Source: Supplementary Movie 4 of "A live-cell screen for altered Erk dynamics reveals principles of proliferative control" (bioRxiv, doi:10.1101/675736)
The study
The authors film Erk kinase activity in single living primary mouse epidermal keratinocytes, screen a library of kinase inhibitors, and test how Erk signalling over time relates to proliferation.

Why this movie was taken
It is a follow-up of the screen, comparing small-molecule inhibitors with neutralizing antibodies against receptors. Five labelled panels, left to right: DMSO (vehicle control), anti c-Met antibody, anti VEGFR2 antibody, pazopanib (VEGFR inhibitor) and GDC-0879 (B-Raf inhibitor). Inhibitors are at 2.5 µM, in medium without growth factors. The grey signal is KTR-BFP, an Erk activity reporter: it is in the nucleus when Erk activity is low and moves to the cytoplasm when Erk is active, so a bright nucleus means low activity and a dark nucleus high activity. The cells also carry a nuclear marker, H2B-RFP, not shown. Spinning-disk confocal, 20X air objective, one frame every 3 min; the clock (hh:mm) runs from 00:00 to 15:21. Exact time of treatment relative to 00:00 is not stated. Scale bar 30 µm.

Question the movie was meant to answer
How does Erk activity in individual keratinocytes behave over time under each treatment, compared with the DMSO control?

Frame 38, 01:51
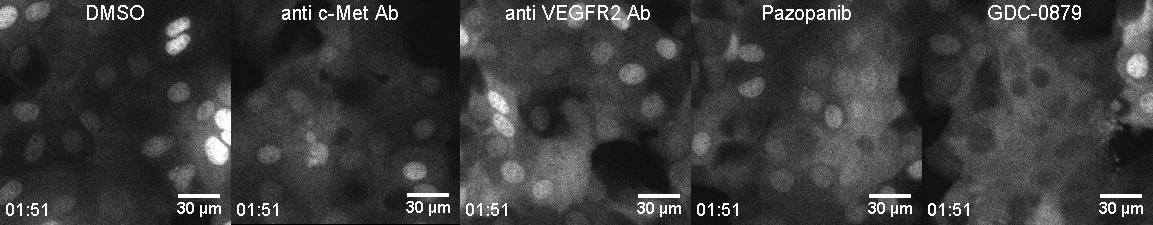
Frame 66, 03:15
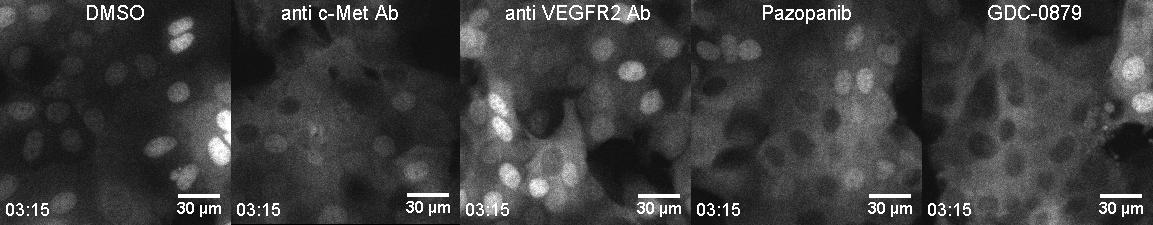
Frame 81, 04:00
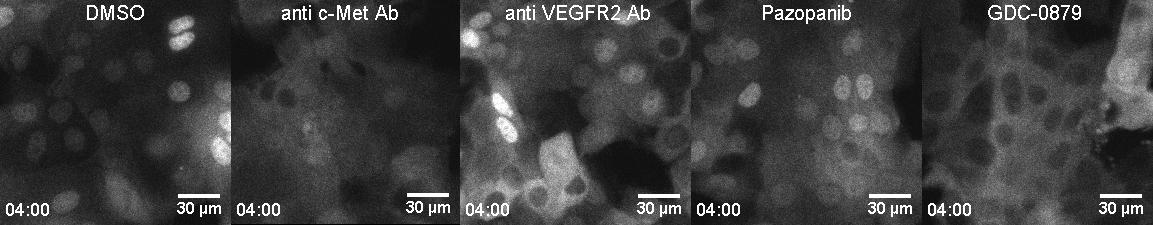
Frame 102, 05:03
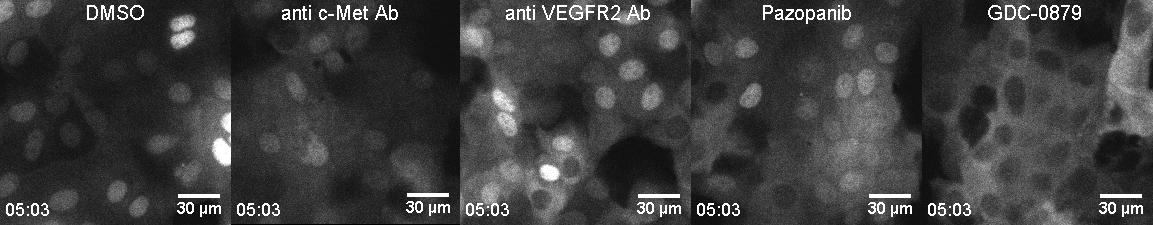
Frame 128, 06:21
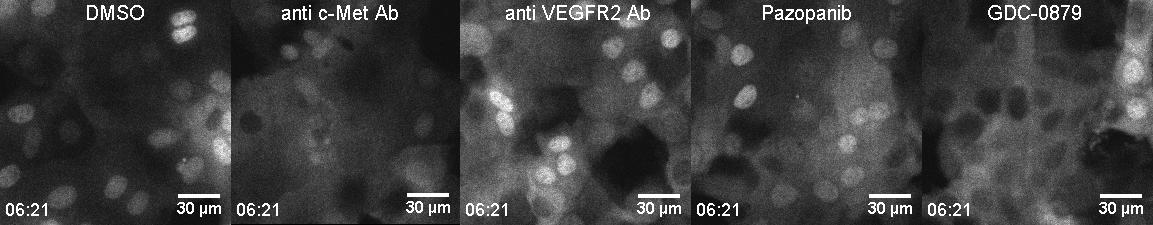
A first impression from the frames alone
A round bright body appears in a dark, KTR-free compartment, disappears, and leaves a long-lived dark cavity that can be mistaken for the nucleus. Frames: a grainy, rounded, KTR-containing body sits at the gap margin from 00:00 to about 01:18. By 01:45 it has lost definition, and a small bright sphere, clearly smaller than a nucleus, lies against a sharply dark compartment beside the strongly expressing cell. The sphere persists to about 04:48 and is gone by 05:03. The dark compartment remains as an oval for many more hours (clear at 05:03, 07:00, 09:36 and 10:48, blurred after about 13:00). At 06:33 to 07:00 the cell's true nucleus is visible to its right as a separate KTR-filled disc, so the later dark oval is probably not a nucleus with high Erk. Inference: a dying cell or fragment was engulfed and digested, leaving a vacuole, or a cell was internalised by entosis. A practical consequence is that automated or visual scoring could read the cavity as KTR exclusion. The notes do not mention it.

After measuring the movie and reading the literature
Small bright body beside a dark, nucleus-like hole
In one spot of one keratinocyte culture a small bright ball, possibly debris from a fading neighbour, appears in an already dark pocket between cells, and a brighter cell then spreads around the pocket, leaving a dark oval that is not its nucleus.

The tests that would settle this (chromatin, a death marker, a membrane dye, z-sections) cannot be run on this movie. What follows is one event, 1 of 1 followed.

At the edge of a cell-free gap in the GDC-0879 panel, a grainy rounded body lies beside a strongly KTR-expressing keratinocyte. Between frames 30 and 31 a bright sphere about 7 um wide appears just above it; its contrast jumps from 0.5 to 39. The grainy body fades over the same period and beads remain at the gap edge. A dying cell shedding a fragment would look like this, but a nucleus leaving focus could also fade.

Three parts of the first account change. The dark compartment was not made by the sphere: the place is dark from frame 1. The sphere is not gone by 05:03: at frames 97-142, 0 of 46 frames fall below 3 SD (lowest 4.1), and 22 of 23 sampled frames show it brighter than its whole surround, though barely at frames 102-110. So digestion is not shown. And the cavity is not securely one long-lived structure: its left wall is near dim-neighbour level until about frame 141, it merges with its lower border at about frame 160, and only from about 170 does it have bright walls all round. This weakens my own reading that the bright cell enclosed it early.

The claim that the oval is not the host nucleus holds for frames 31-142, where a separate nucleus goes bright, dark and bright again. The oval has 0.17-0.22 of cytoplasmic signal, the dark nucleus 0.54-0.62. Later the oval is 0.37-0.41, which overlaps other dark bodies, so darkness alone no longer tells them apart.

A bleb of the bright cell remains a real rival. Sphere brightness matches host cytoplasm, and it correlates with one nearby host patch (r about 0.7), though not with another; the positive control was inconsistent. A low-KTR cell edge is another: such a cell in the same panel is equally dark and becomes two. Whole-cell entosis is unlikely from size and abrupt onset.

The scoring worry is weak. The authors segment H2B-RFP and drop objects lacking either marker. I did not run their code. Figs 3, 4, S1 and S4 and the text do not show the event, and none of 4 other movies shows the sequence at the frames sampled. Engulfment by normal skin-derived cells is in print (PMC6695441), as are long-lived entotic vacuoles (PMC5624876). Nothing new is left beyond one unproved example.

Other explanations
1. Engulfment, digestion and residual vacuole (the first reader's): digestion by 05:03 contradicted by the persisting sphere, and the cavity predates the sphere. Engulfment without digestion 0.2 (inside the 0.5 above).
2. Bleb or finger of the bright host cell in cross-section: 0.25. Sphere brightness is close to host cytoplasm (about 98-100 versus 94-112). Sphere-host correlation r = 0.10 at frames 33-72, but the positive control (host patches r = 0.55 and -0.37) is unreliable, so the test decides nothing. Against my reading: sphere versus upper host patch r = 0.70 at 72-120 and 0.68 at 33-142, which may be proximity or continuity.
3. Low-KTR live cell or its edge, wrapped by the bright cell: 0.15. For: the left wall stays at dim-tissue level, and a low-KTR cell elsewhere in this panel is equally dark (0.11-0.13) and becomes two bodies at frames 92-104. Against: the oval is smaller than a cell.
4. Entosis of a whole cell: 0.05. No cell-sized body enters.
5. Focus or display artefact: 0.05. Registration and sharpness are steady, though local z movement cannot be excluded.
6. Host nucleus with high Erk: excluded at frames 31-142 by the separate nucleus; not tested later, when that nucleus is hard to see.

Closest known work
Nearest opened: PMC6695441 (passages): normal tissue cells, including primary cells from skin biopsies, engulf dead cells; cell-in-cell figures in skin biopsies. Same: non-professional engulfment. Differs: whole necrotic cells, no Erk reporter.
PMC5624876 (opened, passages): entosis in adherent A431 and MCF7, 13 MCF7 cells traced, stages about 1, 7, 3, 3 and >24 h, remnants in a shrinking vacuole. Same: body beside a vacuole-like space for hours. Differs: whole-cell entry, tumour lines.
Abstracts only: PMC13522565, PMC11390485 (epithelial and hair-follicle clearance of apoptotic cells); PMC7395546 (Erk pulses in epidermal stem cells).
Left as new: nothing beyond one unproved example in mouse keratinocytes.

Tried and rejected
Sphere-host correlation: control failed, not used. First sector-contrast script returned nothing and was rerun in shorter form. The claim that the oval is continuously closed from frame 84 was dropped after the wall measurement. Movie 3 GDC-0879 bright bodies in a dark pocket look like nuclei of dim cells, not counted. Dark bodies at the left of this panel are a low-KTR cell becoming two. Anti-VEGFR2 ovals flip dark and bright as nuclei do. Automatic dark blobs in a check include gaps and were not verified as nuclei.

